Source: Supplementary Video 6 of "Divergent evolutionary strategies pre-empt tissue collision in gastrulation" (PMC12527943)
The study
The authors compare fly species and perturb Drosophila melanogaster embryos genetically and optogenetically to study the mechanics of the head–trunk boundary during gastrulation. In normal Drosophila a transient epithelial fold, the cephalic furrow, forms there; it requires the transcription factor Buttonhead (btd).

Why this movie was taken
To compare embryos injected with btd double-stranded RNA in three genetic backgrounds. Three stacked, labelled panels: top, btd RNAi alone; middle, btd RNAi in stg mutants, which lack zygotic string (Cdc25) and so the mitoses of this stage; bottom, btd RNAi in khft (knirps hunchback forkhead tailless) quadruple mutants, used to abolish germband extension, the lengthening of the trunk. White signal is the membrane marker 3xmScarlet-CaaX, showing cell outlines. Each panel is a z-axis reslice (side-on section) from live two-photon stacks. The printed clock is min:sec relative to gastrulation onset, -04:30 to 57:00, about 90 s per frame. Scale bars 30 µm. Head and trunk ends are not labelled in the frames.

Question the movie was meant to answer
How does the shape of the epithelium in section change over time, and does it differ between the three conditions?

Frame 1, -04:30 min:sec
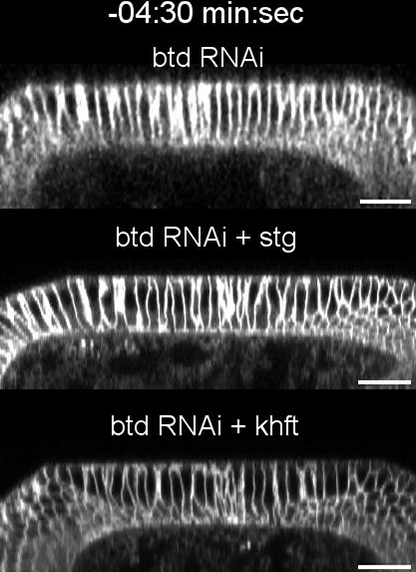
The tissue is the late blastoderm epithelium of the fly embryo, a single layer of tall columnar cells between the vitelline envelope outside and the yolk inside. CaaX-anchored mScarlet marks their lateral membranes, which form as cellularization encloses each nucleus.

In normal *Drosophila*, Buttonhead, together with Even-skipped, positions a row of initiator cells at the head–trunk boundary. These cells shorten, and the sheet folds inward as the cephalic furrow. Soon afterwards, head cells divide in patterned mitotic domains, rounding up and widening at the surface, while the germband extends along the trunk. Both processes could compress the boundary from either side. With btd knocked down, the movie asks how the boundary copes without its furrow. Removing Cdc25 takes away the divisions, and khft takes away trunk elongation, so each source of stress can be tested separately.

Before gastrulation, all three epithelia are smooth and unfolded, with largely upright cells roughly 30–35 µm tall and an even basal border against the yolk. No cell group has visibly shortened or rounded for division. The polygonal profiles toward the ends are probably columnar cells cut obliquely where the embryo curves, not extra layers. The three backgrounds thus start from much the same architecture, so later differences should mostly reflect gastrulation itself.

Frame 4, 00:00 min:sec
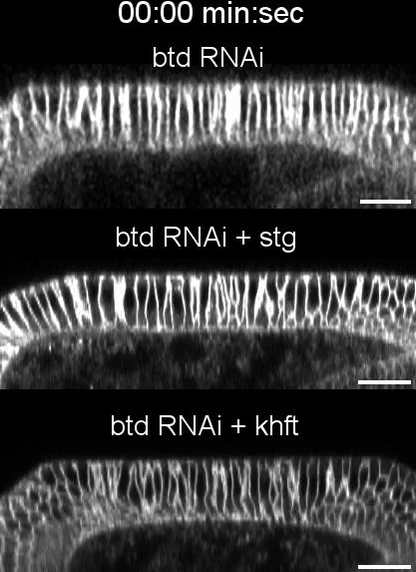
The three epithelia reach gastrulation onset still as flat, unfolded sheets of columnar cells. Over these four and a half minutes their outer surfaces stay smooth, no cell rounds up at the surface for division, and no narrow row of cells shortens or sinks inward. In normal *Drosophila*, initiator cells begin shortening around this time, so their absence fits loss of Buttonhead, though it is too early to be decisive.

The one change in the btd RNAi embryo is slight: the basal border has become gently uneven, sitting closer to the surface along one stretch than its neighbour. Cells or yolk may be shifting there, but no surface indentation accompanies it. A faint band also appears deep in the yolk of the btd RNAi and stg embryos, perhaps tissue moving inside elsewhere, though this section cannot identify it.

Without visible divisions or clear tissue flow, the three backgrounds still cannot be told apart mechanically.

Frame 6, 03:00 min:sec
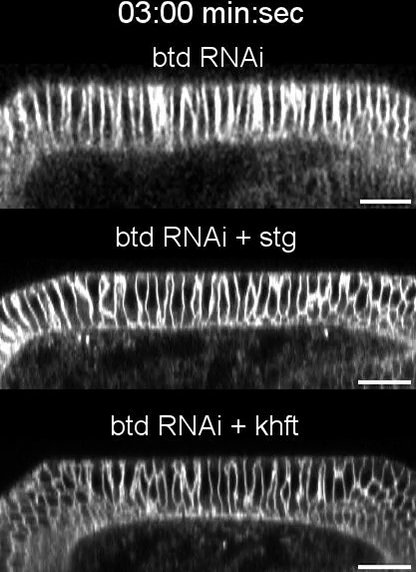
The epithelia are still bending nowhere: three minutes into gastrulation, all three remain a single sheet of tall columnar cells with a smooth outer surface. In normal *Drosophila*, the initiator cells should by now be shortening and beginning to pull the surface inward. No such row appears in any panel, which strengthens the case that btd knockdown has blocked the cephalic furrow, at least in these sections. No cell has clearly rounded up for division either, so the stg embryo has no reason yet to differ.

The cells are probably not still, though. The membrane profiles rearrange from frame to frame while the sheet keeps its height, as if cells were drifting through the section plane. Mesoderm invagination, which draws lateral tissue ventrally at this stage, could cause this, but a single section cannot show that.

Internal tissue is arriving below the sheet. In the btd RNAi embryo the faint deep band has broadened and brightened into a diffuse pale mass, and the yolk beneath the same half of the stg sheet brightens slightly. The uneven basal border above the mass persists without any fold.

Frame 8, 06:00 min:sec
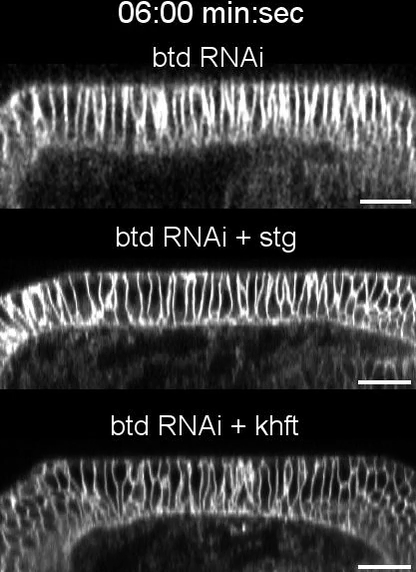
The surface epithelium still holds as an unfolded sheet in all three embryos. By six minutes a normal cephalic furrow would usually show as a distinct cleft. The continuous outer surface and nearly unchanged cell height therefore make loss of the furrow more convincing. No division is clear yet, so the stg background has not been tested.

The visible progress is inside. In the btd RNAi embryo, the pale mass beneath one half of the sheet keeps brightening and now has a rounded edge against the darker yolk, and cell-like membrane outlines have appeared deep on the same side of the stg embryo. This is probably internalized mesoderm, since ventral furrow invagination is under way at this stage, although the section cannot establish its origin. In the btd RNAi embryo the raised basal border lies over this mass, so the tissue may be pressing on the epithelium from below. No comparable mass shows in khft, perhaps only because its section lies elsewhere.

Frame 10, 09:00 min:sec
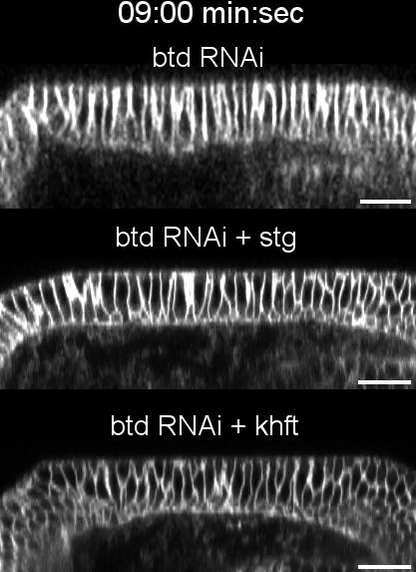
The three epithelia still have no fold. Nine minutes into gastrulation, when a normal cephalic furrow would be deep, the outer surface is continuous and the cells remain about as tall as before. Buttonhead loss therefore looks effective, and the missing furrow is hard to put down to delay.

The sheet is being remodelled mainly from within. In the btd RNAi embryo, the basal border has become bowed, thinner near one end and deepest mid-section, and the internal tissue beneath the other half now resolves into a band with membrane-like streaks. That supports cells rather than yolk, probably mesoderm. The mass has lost its rounded edge near the middle, however, so it may be spreading or leaving this section, which weakens the idea that it pushes the epithelium up.

In stg and khft, more membranes slant or zigzag, consistent with cells tilting or sliding through the section. No cell has clearly rounded for division, and trunk elongation cannot be judged here, so the backgrounds remain mechanically indistinguishable.

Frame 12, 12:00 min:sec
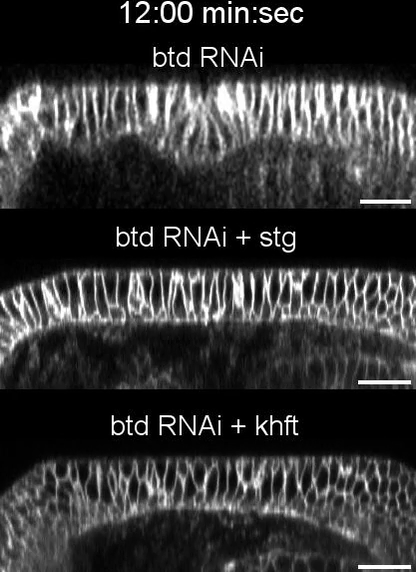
The epithelium of the btd RNAi embryo has begun to buckle. A notch about 4–5 µm deep was forming in the outer surface by 10:30. In the next 90 seconds it roughly doubles, while cells beneath it crowd together at their outer ends and fan out basally, bulging toward the yolk. This is near where the basal border was already deepest at 9 minutes, so the bow was probably an early sign of it.

The cells on one side of the bulge shorten at the same time, from about 38 to 31 µm, so the basal border rises above dark yolk there. In btd mutants, cells entering mitosis let go of the basal side, round up apically and squeeze undivided neighbours, which fold first (PMC12527948). Shortening beside the notch would fit that, although no cell here is clearly round yet.

Bending this abrupt, and later than a normal cephalic furrow, suggests a compressed sheet giving way rather than initiator cells pulling it in. Incomplete btd knockdown with a delayed furrow remains possible.

The stg and khft sheets stay flat, the first difference between backgrounds. Divisions and trunk elongation may both matter, but the difference could be timing alone. Cell outlines now appear deep in khft too, so its earlier lack of internal tissue was not lasting.

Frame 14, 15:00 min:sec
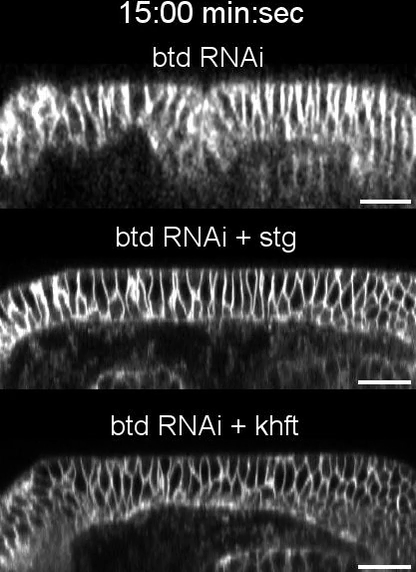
The buckle in the btd RNAi embryo is becoming a true fold. Below the surface notch, the cells' outer ends meet along a bright seam running into the sheet, and neighbours on both sides lean toward it while the bulge spreads into the yolk. Beside the bulge, the basal border has risen into a sharp peak, so the cells above it are now under 30 µm tall.

Those cells have become wider near the surface and taper basally, which looks like early mitotic rounding, but no division is resolved. A second dip opened near one end from 13:30 and is by now about as deep at the surface as the first, 6–8 µm, though no bulge forms beneath it. Normal embryos form one cephalic furrow at a fixed place, whereas btd mutants average about two ectopic folds per side (PMC12527948). Bending at two sites therefore favours compression over a delayed furrow.

The stg and khft sheets remain flat and evenly tall, which makes a mere lag less likely. Deep beneath the stg sheet, an arched row of cells has risen into section, and the khft row is clearer. Internal tissue is therefore moving in both, without folding the surface.

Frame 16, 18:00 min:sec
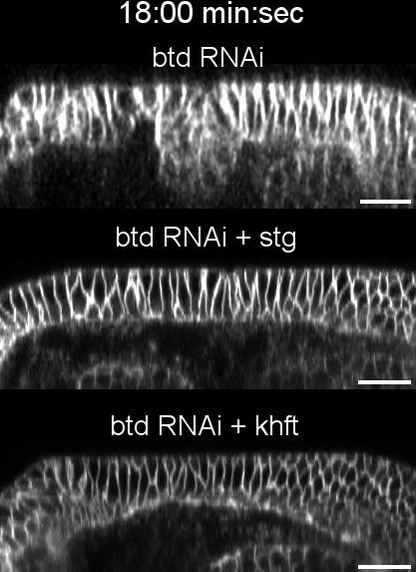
The fold in the btd RNAi embryo is deepening as the epithelium is carried inward. The bulge into the yolk has become a steep-sided block more than 60 µm deep from the surface, against under 40 µm for the flat sheet, and cells on one flank still lean toward it. At 16:30 the outer surface dipped in a clear V. By 18:00 that opening is less distinct, so the lips may be closing together.

Beside the fold, the remaining cells have shortened to roughly 23 µm and broadened into wide cups with rounded bottoms held at the surface, their basal ends withdrawn. This is the shape of mitotic rounding, though no daughter cells are visible and stretching by the fold could add to it. If they are dividing, their widening outer ends would push their neighbours toward the fold. The second dip has begun to relax without becoming a fold.

The stg epithelium shows its first sign of bending. A dimple of about 2 µm appears in its outer surface at 16:30, and by 18:00 a few cells lean together at their outer ends beneath it. It is too small to call a fold. The khft sheet keeps its height and smooth surface, although its cell outlines rearrange.

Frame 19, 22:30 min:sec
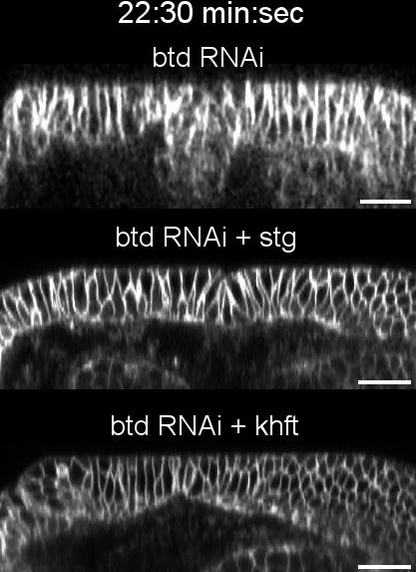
The stg epithelium is bending. The dimple that opened at 16:30 has grown slowly to about 4 µm, and several cells now converge there at their outer ends and fan out basally. Its buckling is therefore delayed, not prevented. Because these cells lack zygotic Cdc25, dividing cells cannot readily explain the notch, and trunk elongation probably supplies the compression. The basal border has not bulged as it did in btd RNAi. In a parallel study, btd–stg double mutants did not form ectopic folds at all (PMC12527948), so a weak buckle like this one may not occur in every embryo.

In the btd RNAi embryo the inward block narrows but stays deep, flanked by the same shortened cells, so it seems to be tightening more than growing.

The khft sheet keeps a smooth outer surface, but its basal border has sharpened into a peak over cells shortened to about 27 µm. Some of these are starting to broaden outside and narrow basally, and rounder profiles appear near one end. Mitotic rounding is the likely cause of both, though no daughter cells are clear. Without trunk elongation, this sheet has not folded.

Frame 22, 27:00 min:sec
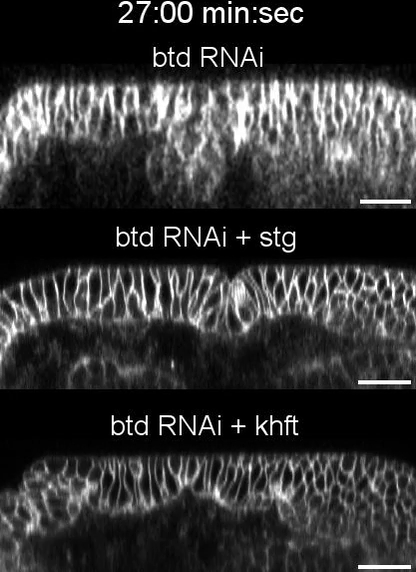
The stg epithelium is now buckling through its full thickness. Its outer notch deepens steadily to a V of about 7 µm, and from 24:00 the fanned cells beneath it bulge into the yolk while the basal border arches up beside them. The cells bend inward without shortening, unlike normal initiator cells: from the floor of the V to the basal border they still span about 31 µm. This strengthens the case for passive buckling without zygotic Cdc25-driven divisions, with trunk elongation the probable load.

In the btd RNAi embryo, the fold stays deep and closed at the surface. Its buried part has become a rounded lobe with branching membranes inside. On one flank, slender neighbouring cells pack into a bright seam that ends at the basal border, probably cells squeezed or tilted by the lobe.

The khft sheet remains flat outside. Cells over its basal peak have become broad at the surface and pinched basally, the opposite polarity to a fold and the shape expected of cells rounding apically for mitosis. The basal border swells on both sides, where cells stay tall, and a second basal rise starts farther along. Rounder cells gather at one end, perhaps also dividing, but they have not folded the sheet.

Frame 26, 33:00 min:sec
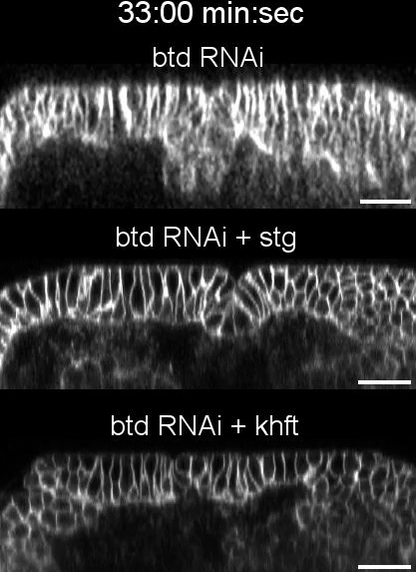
The stg epithelium keeps folding, but slowly, and is nearly at its limit. Its outer cleft reaches about 9 µm by 31:30 and then gains little, while the basal bulge barely advances. Cells on both flanks now curve toward the cleft as if the lips were being carried in. From the cleft's floor to the basal border the tissue still spans about 31 µm, the height of the flat sheet, so the whole layer is being carried in. Some profiles below the seam look shorter, but tilting out of section could explain them. Without zygotic Cdc25-driven divisions, continued loading by trunk elongation remains the likely cause.

The btd RNAi fold persists as a closed, deep lobe without clear further growth, so it is neither resolving nor deepening. Bright streaks appear along the basal border beyond its flank from 31:30, perhaps flattened cells or membranes sliding beneath the epithelium.

The khft sheet still has no clear outer fold. Where its basal peak stood, two neighbouring cells have become broad and round-bottomed at the surface, the clearest sign yet of mitotic rounding, and only a dimple of a few micrometres lies between them. Another stretch of basal border rises, leaving cells there under 20 µm tall, while unrounded cells between stay tall and crowded. Rounding cells probably account for these shifting basal contours, without enough compression to fold the sheet.

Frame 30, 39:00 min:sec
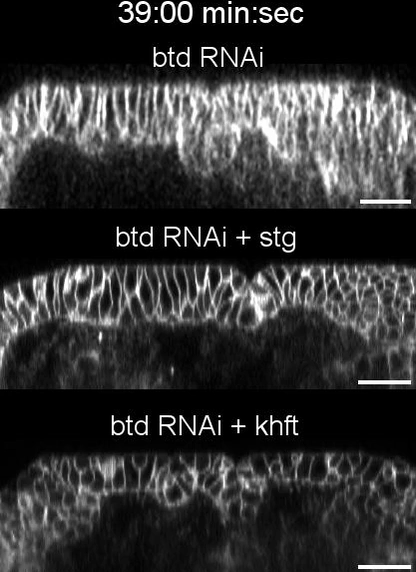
The khft epithelium has now started to bend. Many of its cells round and shorten until much of the sheet is nearer 20 µm tall. At 36:00 a notch about 7 µm deep opens in the outer surface over a cluster that bulges into the yolk, and by 37:30–39:00 a second cluster of rounded cells hangs below the sheet beside it. These cells retain string, so mitotic rounding and widening could supply a local load without trunk elongation, though no daughter pair is resolved. The bend is late and local: the clusters reach only 10–15 µm below their neighbours, far less than the btd RNAi fold. A surface view of this genotype from the same study marks two small buckles at 39:00, so both clusters may be shallow buckles.

The btd RNAi fold is retreating: its buried lobe becomes rounder and roughly 10 µm shallower, perhaps as its cells are drawn back into the sheet or leave the section.

In stg, the cleft stays open at about 9 µm, but shifts roughly 8 µm along the sheet, probably trunkward. By 39:00 its basal bulge has flattened and membranes crowd brightly beneath it. The lack of further deepening suggests loading has eased, or that cells are being redistributed around the cleft.

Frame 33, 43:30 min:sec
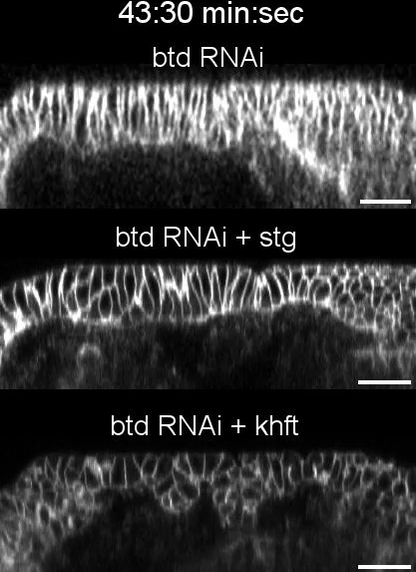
The btd RNAi epithelium is unfolding. Its buried lobe shrinks at 40:30 and has lost its rounded outline by 42:00, leaving tall, slender, upright cells over a nearly level basal border where it had bulged. The cells look reabsorbed into the sheet, with no sign of shedding, although sideways movement out of the section could contribute. In a passive buckle this would follow once compression eases and the tissue springs back, probably as divisions finish and trunk elongation slows. Reversal alone is not proof, because the normal cephalic furrow also unfolds without trace (PMC12527948). The bright oblique band remains and lengthens beyond the former fold, so it is probably internal tissue or a basal boundary rather than part of the fold.

The stg sheet relaxes too: the basal crowding disperses, cells realign, and the cleft shrinks to about 5 µm, half its depth. Its recovery cannot depend on string-driven divisions ending, favouring reduced trunk loading there.

In khft, a shallow outer notch of about 5 µm persists, and two clusters of rounded cells hang beneath the surface row. One encloses a round profile, as if cells had been carried in or cut off below the sheet. They may be small buckled pockets, daughters or internalizing cells, which this section cannot separate.

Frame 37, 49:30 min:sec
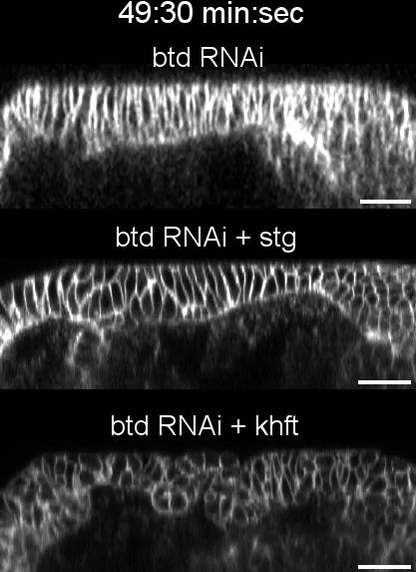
The stg epithelium finishes unfolding. Its remaining cleft is only a faint dip by 45:00 and gone by 46:30, leaving a smooth outer surface over near-parallel columnar cells. The cells that had converged there rejoin the sheet, with none visibly shed. Both folds were therefore transient, as expected if the epithelium buckled under load and sprang back when it eased, although tissue sliding through the section could contribute. The basal border still arches, with shorter cells above it, so cell height varies without a fold. A bright-rimmed cell group also becomes clear just beneath the opposite half of the sheet, probably internal tissue.

The btd RNAi sheet stays flat outside, with slender, crowded cells and a smoother basal border. The bright oblique band shortens and thickens without drawing the surface in, supporting internal tissue or a basal boundary.

In khft, the shallow outer dent remains. From 45:00 one of the hanging clusters has become a compact rosette of cells around a shared centre beneath the surface row. By 48:00–49:30 two large, matched profiles share a straight wall there, with bright spots at its outer end. They could be daughters, internalizing cells or a buckled pocket cut across; this section cannot distinguish these.

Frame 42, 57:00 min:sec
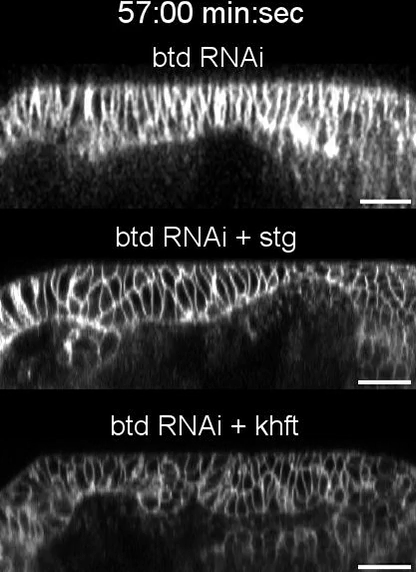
The three epithelia end the movie with no outer fold. In khft, the last shallow dent smooths out over this interval. The cell group beside it realigns into tall, packed columns, while the rosette shrinks toward the basal border but persists, so its identity stays open. A row of cells, probably internal tissue, also becomes clear below the sheet.

The stg surface stays smooth, but cells over its basal arch thin from roughly 17 to 10 µm. Since no cleft returns, this looks like local flattening or stretching, though oblique cutting could contribute. Large rounded cells become distinct beneath the sheet's opposite half, probably internal tissue. The btd RNAi sheet barely changes, apart from its deep bright band shortening and breaking up.

Without Buttonhead, buckling was earliest and deepest with both divisions and trunk elongation intact, later and shallower in stg, and only late, small and local in khft. Both processes probably load the head–trunk boundary. Which contributes more cannot be read from this ranking, because khft also removes patterning genes and each condition is represented by one embryo and one section.

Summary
The epithelium at the head–trunk boundary normally folds early because Buttonhead helps specify initiator cells that shorten and invaginate. With btd knocked down, all three sheets stayed flat through 9:00, with no row of initiator-like cells.

The btd RNAi sheet then bent abruptly. A notch appeared at 10:30, became a deep closed fold by 18:00 and lasted past 30 minutes. Cells beside it shortened from about 38 to 23 µm and rounded up at the surface, as mitotic cells do. The stg sheet dimpled at 16:30, and its cleft grew slowly to a plateau of about 9 µm at 31:30–39:00. The khft cells rounded and shortened from about 22:30, but a notch of 5–7 µm opened only at 36:00, over small clusters bulging basally.

All three relaxed: the btd RNAi fold by 42:00, the stg cleft by 46:30 and the khft dent by 57:00. Late bending, at more than one site in btd RNAi and without cell shortening in stg, fits a compressed sheet buckling, probably loaded by head divisions and trunk elongation. Reversal fits too, but the normal furrow also unfolds. No daughter pair or trunk flow was resolved, and incomplete knockdown could contribute to the btd RNAi fold.

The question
The epithelium bends late and transiently, and differently in each condition. The fold is early and deep in btd RNAi (12:00–39:00), later and shallower in stg (22:30–43:30), and late, small and local in khft (36:00–54:00). The 18:00 frame separates btd RNAi from the other two, 33:00 separates stg from khft, and 57:00 shows all three flat outside.

The movie answers the descriptive question clearly for these embryos, but the cause only partly. The differences suggest that both processes load the boundary. A parallel study of btd and eve mutants found each necessary and neither sufficient for ectopic folds, with none in btd–stg double mutants (PMC12527948). The stg cleft here is weaker than the btd RNAi fold but real, so loss of divisions reduced buckling without abolishing it. The relative weight of the two loads stays open, because khft also removes patterning genes and there is one embryo and one section per condition.

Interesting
1. The folds reverse without visible cell shedding, and the stg cleft does so without zygotic string-driven divisions. Falling trunk load and elastic recovery may suffice. I am fairly sure of the flattening, less of the cause, because cells may leave the section. Track cells in 3D, and laser-cut the sheet before and during unfolding to compare recoil.

2. Cells in khft form a rosette beneath the surface row from about 45:00, after a cluster bulged basally at 36:00–39:00. It may be a small buckle pinched between rounding cells; in normal embryos, some head cells also divide perpendicular to the surface and neural precursors leave the epithelium. My confidence is low. Label spindles, apical membrane, and neural precursors with Deadpan or Worniu.

3. Cells over the stg basal arch thin to roughly 10 µm by 57:00, after the cleft closes. Undivided cells may be stretched to cover area, or may be flattening amnioserosa. The thinning is moderately certain, its cause unknown. Measure cell volume and apical area in 3D, and stain for Hindsight.

